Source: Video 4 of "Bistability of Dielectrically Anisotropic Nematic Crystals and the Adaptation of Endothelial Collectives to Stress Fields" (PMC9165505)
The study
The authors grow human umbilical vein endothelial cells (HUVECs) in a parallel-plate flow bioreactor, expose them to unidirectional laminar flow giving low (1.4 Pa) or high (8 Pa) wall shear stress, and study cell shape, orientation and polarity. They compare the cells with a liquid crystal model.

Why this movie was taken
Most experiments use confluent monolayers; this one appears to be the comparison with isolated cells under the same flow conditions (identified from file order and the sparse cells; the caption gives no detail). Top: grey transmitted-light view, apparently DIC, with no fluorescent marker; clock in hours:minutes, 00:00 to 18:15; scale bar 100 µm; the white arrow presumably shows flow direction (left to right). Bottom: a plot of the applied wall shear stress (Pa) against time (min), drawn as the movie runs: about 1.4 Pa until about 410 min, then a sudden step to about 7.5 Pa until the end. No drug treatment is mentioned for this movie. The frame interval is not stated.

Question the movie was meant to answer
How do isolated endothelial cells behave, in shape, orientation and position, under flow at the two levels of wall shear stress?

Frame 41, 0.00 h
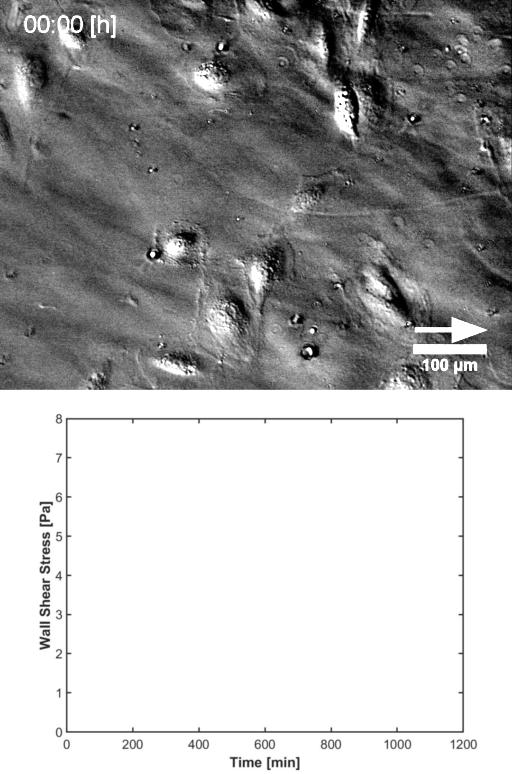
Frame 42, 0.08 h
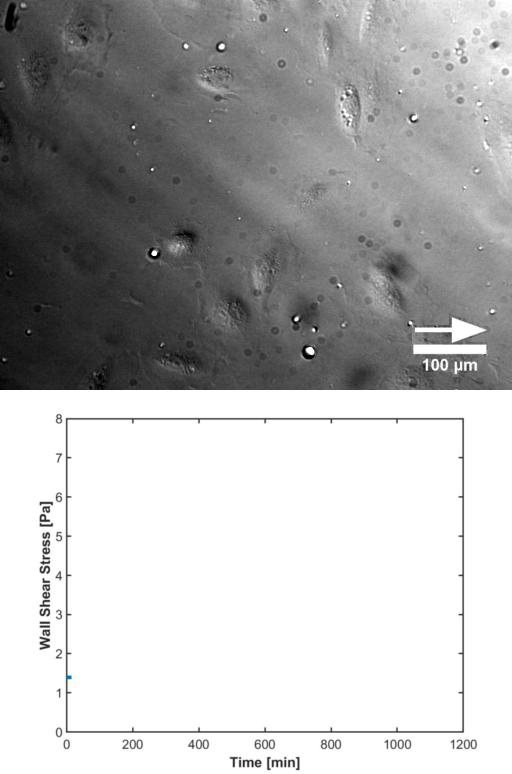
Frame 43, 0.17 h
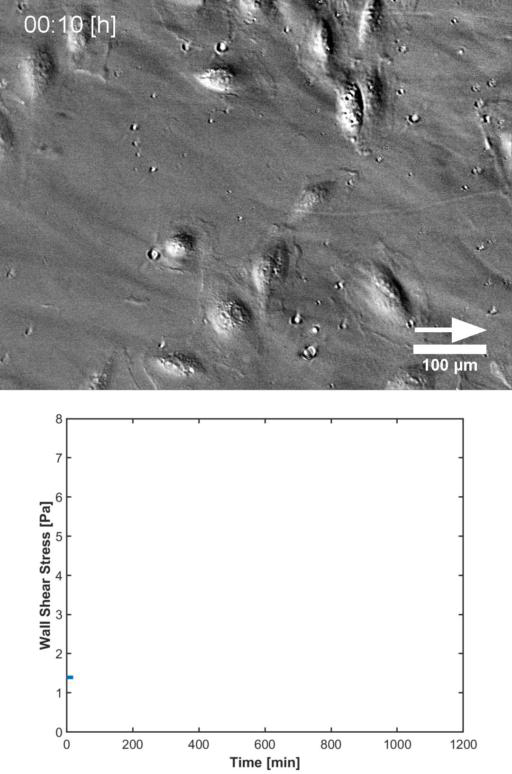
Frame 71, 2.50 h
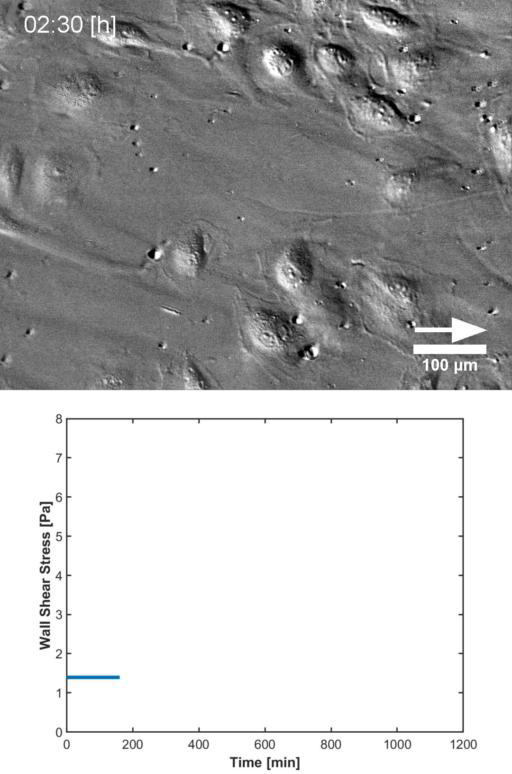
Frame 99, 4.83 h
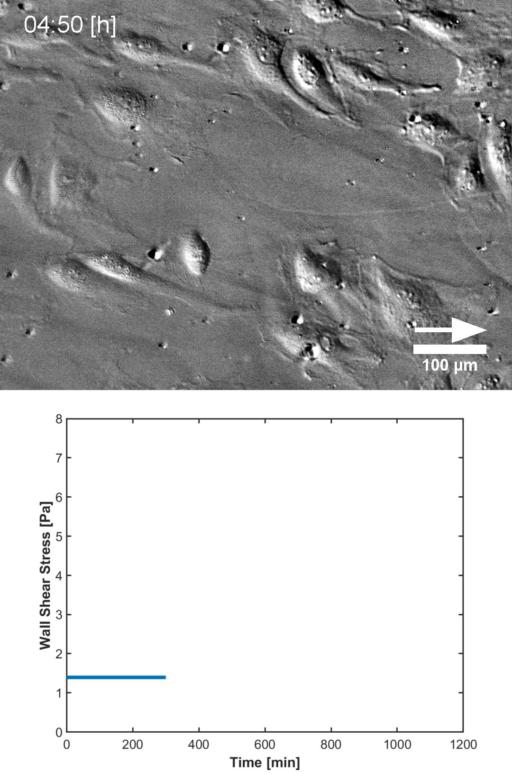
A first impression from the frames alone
Cells share an off-axis tilt with one handedness, with exceptions close to a fixed line. Seen: from about 6.75 h most cells taper downstream toward the same side of the flow axis. Their net travel leans the same way, and the tilt survives the fivefold rise in shear. Cells tilted the opposite way, such as the central spindle's tail (11.4-13.5 h) and the slim spindle (about 17.2 h), lie close to a faint fixed line that itself rises the other way. Known: endothelial cells follow fine topography and can show intrinsic chirality. Inference: flow may set the downstream direction while local substrate features, or a constant chiral bias, set the angle. This matters because the isolated cells are the control for a monolayer orientation model.

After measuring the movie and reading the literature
Isolated cells under flow match surface streaks
In the one movie of isolated vessel-lining cells under flow, most cells lean about 20 to 30 degrees to one side of the flow arrow, and their local angle partly matches faint streaks that were on the surface before the cells lined up; whether the streaks cause the lean is untested.

The tests that would settle the cause - turning the slide, reversing or stopping flow, a replicate slide - cannot be run: there is one sparse movie and one field. What follows is association.

The tilt is there. At 0.75 h the cells are compact and point in all directions (S 0.12, n=10). By 6.75 h at 1.4 Pa they are elongated with mean axis 29 degrees below the arrow, 17 of 18 on the same side. Under 7.5 Pa the mean stays between 17 and 29 degrees. Altogether 100 of 113 drawn axes fall and 9 rise, with cells recurring between frames. All 15 tracked cells end lower on screen, median 16 degrees. But the one creeping bead moved at 7-9 degrees, so part of the lean may simply be the true flow axis in the camera frame.

The optics are a trap. DIC shear favours falling features, and disordered monolayers read +42 degrees by image gradients. Agreement between mean cell angle and mean streak angle is therefore weak evidence, and the corrected texture of this movie does not reproduce the tilt. The better test is local. I mapped streaks in frames 43-77, cells masked, and compared later axes with the streak beneath each. They correlate (r 0.44, n=93, median difference 6 degrees), and 0 of 118 displaced maps did as well; removing the curved-line zone left r at 0.44. The 1.4 Pa frame alone was not significant, and track directions matched only weakly.

The line story is mixed. The curved line was there first, and the central spindle's tail lies 3 pixels from it in four frames, less tightly in a fifth. Yet only about 5 of the 9 rising axes lie near a known fixed line. The slim spindle near 17.2 h does not, and another cell lies over the rising line while falling 17 degrees. The tail may be pinned rather than guided.

Chirality is disfavoured, not excluded: 0 of 4 confluent flow movies hold the same sign, but they are not sparse.

The paper gives Video S4 one sentence. The figures I opened, Figure 1 and Figures S11-S12, show monolayers, with angles folded to 0-90 in Figure 1 and S12; Figures 2-5 were not opened. Gelatin-coated silicone could carry streaks; that is inference.

Contact guidance of endothelial cells is known, and the nearest paper I opened (PMC9579341) combines gratings and flow. What may be new is only that unplanned streaks bias isolated cells in this control: a caveat, not a mechanism.

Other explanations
1) True flow axis rotated relative to the arrow (camera or chamber): about 30% as main cause of the mean tilt. The single bead moved at +7 to +9, which would account for roughly half of the travel lean (+16) and about 8 deg of the axis tilt (17-29). Against: leaves 10-20 deg of axis tilt and the local match unexplained. n=1 bead, which may itself be steered.
2) Intrinsic chirality: about 10%. For: same sign at both shear levels; published for endothelial cells. Against: DIC-corrected confluent movies do not keep the sign (S2 mostly -3 to -8, once +12; S5 ends -17; S3 about -73 to -83; S6 +28 in its first measured frame, then about -66 to -85), and angle follows position. Not excluded: no other sparse movie, and the correction assumes an isotropic start.
3) DIC artefact: real for texture; about 10% as main cause of the drawn tilt. Against: outlines at 0.75 h show no tilt with the same optics, and a uniform bias cannot make a position-specific match. For: corrected texture in this movie does not reproduce the tilt.
4) Streaks laid by cells: not before alignment during the recording, since they are present in frames 43-77; laid before recording, by cells or washing, remains possible.
5) Neighbouring cells aligning with each other, or map and cells sharing a smooth gradient: about 10%; map shifts address this only in part.

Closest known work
Nearest opened: PMC9579341, same group: HUVECs on 1 micrometre gratings and under 1.4 Pa; cites Robotti 2014 (not opened) for gratings up to 10 Pa. Same: surface texture and flow on HUVECs. Differs: engineered gratings, confluent cells, angles folded to 0-90.
PMC9165505 (source, opened): gratings align static monolayers by contact guidance; not isolated cells under flow.
Abstract openings only: PMC9120158 and PMC5372752 (grooves guide endothelial cells); PMC6527183, PMC9729015, PMC10881055 (endothelial chirality).
Left as new: only that incidental, unplanned surface streaks may bias isolated cells in this control. Five searches found no paper reporting that; they do not prove absence.

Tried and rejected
Raw gradient orientation: dominated by DIC shear. DIC-corrected texture in the main movie: -15 to +7 after frame 150, against the outlines; calibration came from other movies at higher magnification, so not trusted, but it is a negative. Automatic segmentation merged cells and showed no order at frames 140-180. Whole-field phase correlation gave inconsistent shifts. Moving-spot search returned mostly cell granules, leaving one bead as passive reference. Label-shuffle nulls replaced by map shifts for axes; tracks were not retested. An earlier draft gave the median travel angle as +13; the listed tracks give +16.

